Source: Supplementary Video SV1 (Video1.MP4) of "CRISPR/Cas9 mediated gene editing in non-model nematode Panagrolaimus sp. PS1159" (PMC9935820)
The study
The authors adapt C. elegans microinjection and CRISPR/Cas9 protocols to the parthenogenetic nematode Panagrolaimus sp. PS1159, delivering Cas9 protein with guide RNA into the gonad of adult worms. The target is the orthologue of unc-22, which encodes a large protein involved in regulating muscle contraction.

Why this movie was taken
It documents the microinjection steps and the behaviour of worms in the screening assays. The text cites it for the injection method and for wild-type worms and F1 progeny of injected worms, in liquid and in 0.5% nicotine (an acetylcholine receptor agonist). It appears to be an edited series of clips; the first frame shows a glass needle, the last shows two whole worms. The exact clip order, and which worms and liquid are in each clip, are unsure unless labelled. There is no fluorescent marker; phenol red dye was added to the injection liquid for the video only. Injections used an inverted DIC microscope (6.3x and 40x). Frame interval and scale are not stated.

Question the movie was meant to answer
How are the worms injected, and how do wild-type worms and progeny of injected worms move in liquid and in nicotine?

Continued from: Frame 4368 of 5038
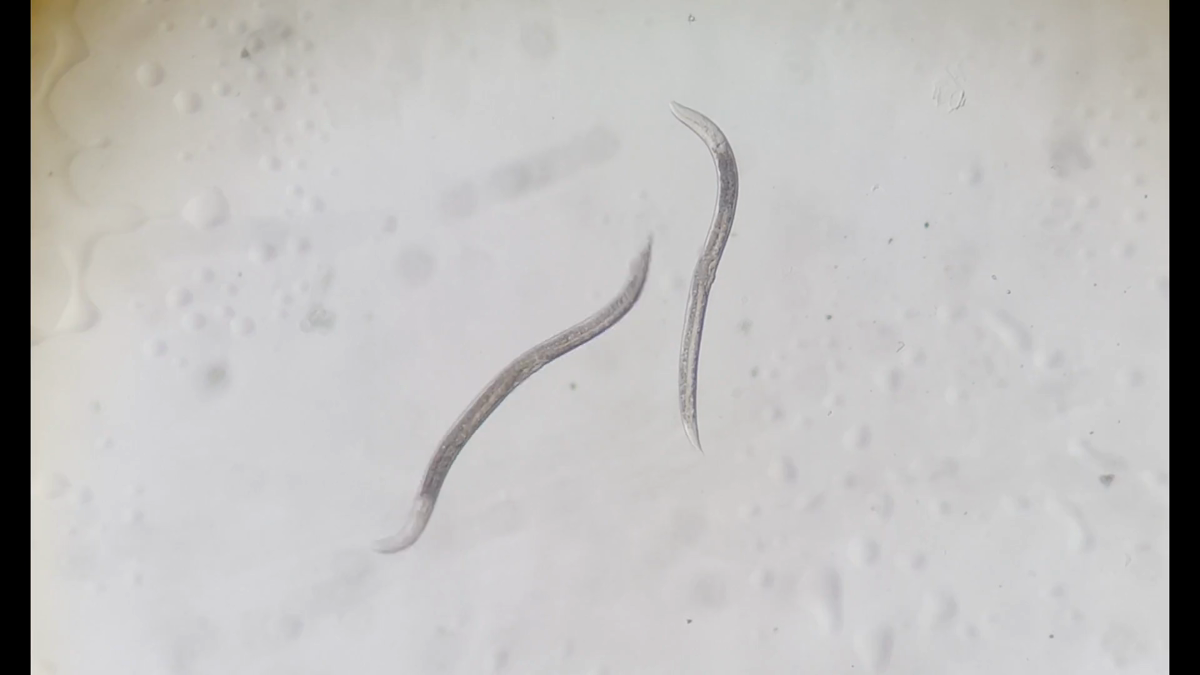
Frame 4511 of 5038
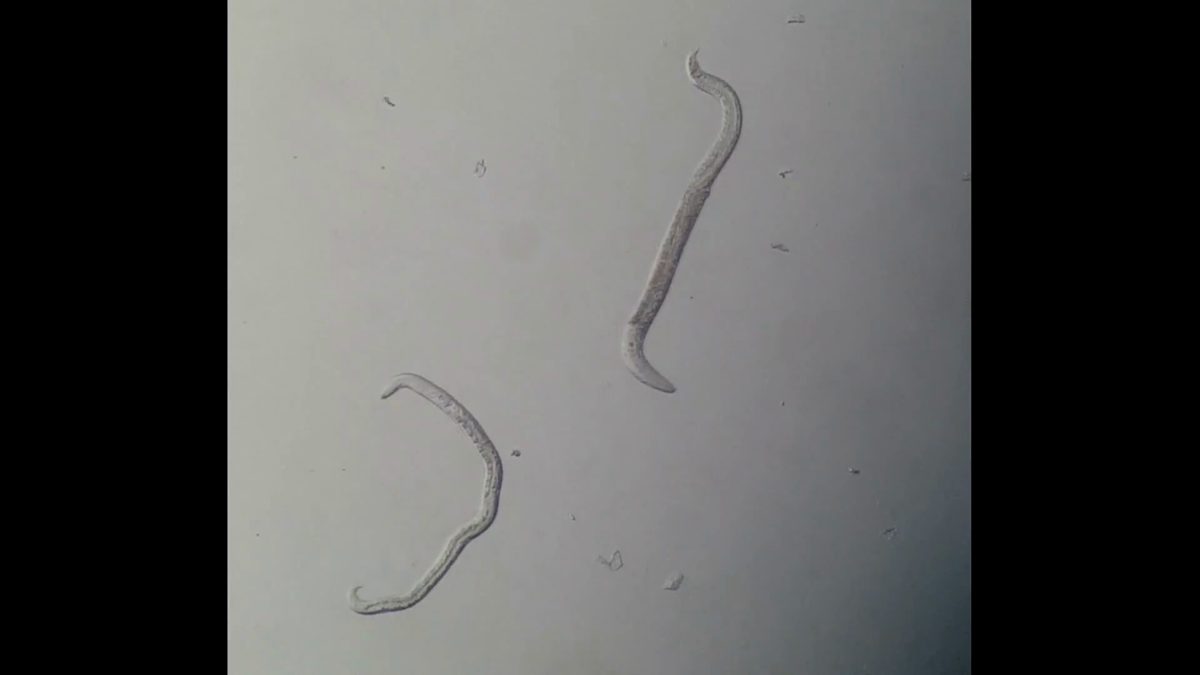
The thrasher's neuromuscular system keeps working, while its neighbour bends only when pushed. Dorsal and ventral body-wall muscles carry the thrasher through S shapes, with one brief hesitation, and C-bends to opposite sides. After the earlier tail pass the quiet worm is displaced by about a quarter of its body width, including slightly headward, and settles back over about 60 frames. The thrasher's tail meets its hind body again later, with another small shift, and finally hooks it so that the hind half is bent aside just before the cut. Each displacement follows a contact, so passive push is the simplest reading, though a weak response is not excluded. Firm adhesion is now unlikely. In *C. elegans*, touch near the tail normally triggers forward escape, so simple rest also looks less likely; paralysis, weak muscle or poor health remain possible.

The movie then cuts to two other worms, unlabelled so far. One is stout with a dark granular gut; the other is thinner, paler and kinked near midbody. Both bend sharply at their ends. This could reflect locally uneven muscle contraction, perhaps in nicotine, but one posture cannot distinguish sustained contraction or twitching from a moment of ordinary movement. Neither treatment nor genotype is shown.

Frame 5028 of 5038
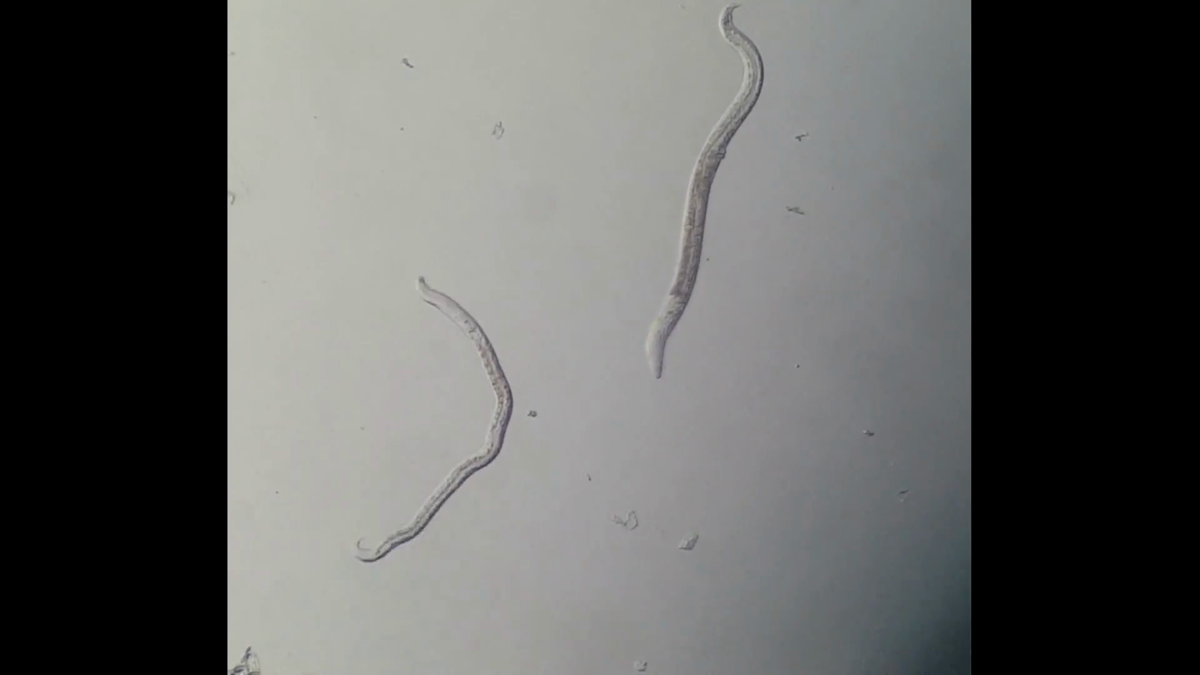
The body-wall muscles of both worms keep contracting, but neither throws its body from side to side. The stout worm's clear end, probably the head, slowly straightens, bends to nearly a right angle just beyond the dark gut and straightens again, while its trunk stays almost straight. The thin worm is livelier: its clear end flicks to opposite sides, and its whole C-shaped body tightens and opens irregularly, roughly every 40 frames. The C never reverses, and the midbody kink and hooked tail persist. Muscle on the inner side of the curve therefore seems to stay contracted, with no alternation of dorsal and ventral bends along the trunk. Neither worm makes real progress; most displacement is shared with nearby debris.

The caption "strong twitcher" fits muscle contracting out of step, as when twitchin loss disrupts sarcomere control in *C. elegans*, perhaps here with more unc-22 copies cut. It does not say which worm is meant, and fine twitching is not resolved. The thin worm's restless, irregular bending makes it the likelier candidate, and the slow, stiff stout worm could be a largely nicotine-paralysed wild-type-like animal, but this is a guess. Continued flexing argues against complete paralysis in both, and neither nicotine nor genotype is shown.

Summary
Cas9–guide RNA must enter the PS1159 germline so that cuts in unc-22 reach offspring, where altered body-wall muscle would reveal the damage. The needle is filled by frame 430, shown with a trapped bubble around 969–1101, and open by about 1315, when the first of two dyed drops swells at its tip. An adult is picked by 1739, washed in M9 by 2025, and bends in oil by 2223, so its muscle works. By 2784 it is stuck down, probably by capillary adhesion to dry agarose. The needle is aligned beside the probable ovary by 3444 and dents the tough cuticle by 3521. It punctures at about 3583, under "Inject into the gonad", and from about 3700 phenol red spreads both ways along the pale band, as expected of shared germline cytoplasm. The movie then turns to muscle: from 4114 to about 4510 one worm thrashes beside a still one, captioned "weak twitcher". From there to 5028, captioned "strong twitcher", one worm slowly flexes its head and another tightens and opens a C that never reverses. Editing itself is never seen.

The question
The movie answers the injection half clearly and the movement half only partly. Fill, open, pick, wash, immobilise, align and inject appear in sequence (430–4104), with dye entering the gonad from about 3700. One worm thrashes with deep alternating C-bends, about one cycle per 60 frames, while its neighbour moves only when stirred or pushed (4114–4510). Two others bend without alternating trunk waves and make little progress (4510–5028). These differences fit altered muscle control in F1 progeny. However, the captions do not say which worm is meant, and neither liquid nor genotype is labelled. The still worm could be the weak twitcher, or a nicotine-paralysed wild-type-like worm beside a weak twitcher. No individual twitch is resolved, and no clip is identified as wild type in liquid alone.

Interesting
1. Dye spreads quickly in both directions inside the pale band, with a second line beside the intestine (3700–4104). The ovary may be an open syncytium, with the line marking its other limb or leakage into the body cavity. Moderately confident for the ovary, low for the line. Test with membrane staining and fluorescent Cas9, following the label into oocytes.

2. Worms apparently sharing one drop differ sharply. The still one is rocked by its neighbour's beats and shifted by tail contacts at about 4357, 4465 and 4492–4501, yet makes no clear bend of its own. This argues against adhesion; nicotine paralysis, different numbers of edited copies, mosaic editing or poor health remain. The difference is certain, its cause is not. Test by filming each worm before and during nicotine, then sequencing unc-22 in each.

3. In the last clip the trunk never alternates: the stout worm's stays almost straight while its probable head flexes slowly, and the thin worm's C tightens and opens on one side only, roughly every 40 frames (4510–5028). One-sided sustained contraction, or head and trunk muscle differing in nicotine sensitivity or extent of editing, could explain this. Low confidence, with two worms. Test with high-speed filming of head and midbody, calcium imaging in muscle, and wild-type controls with and without nicotine.

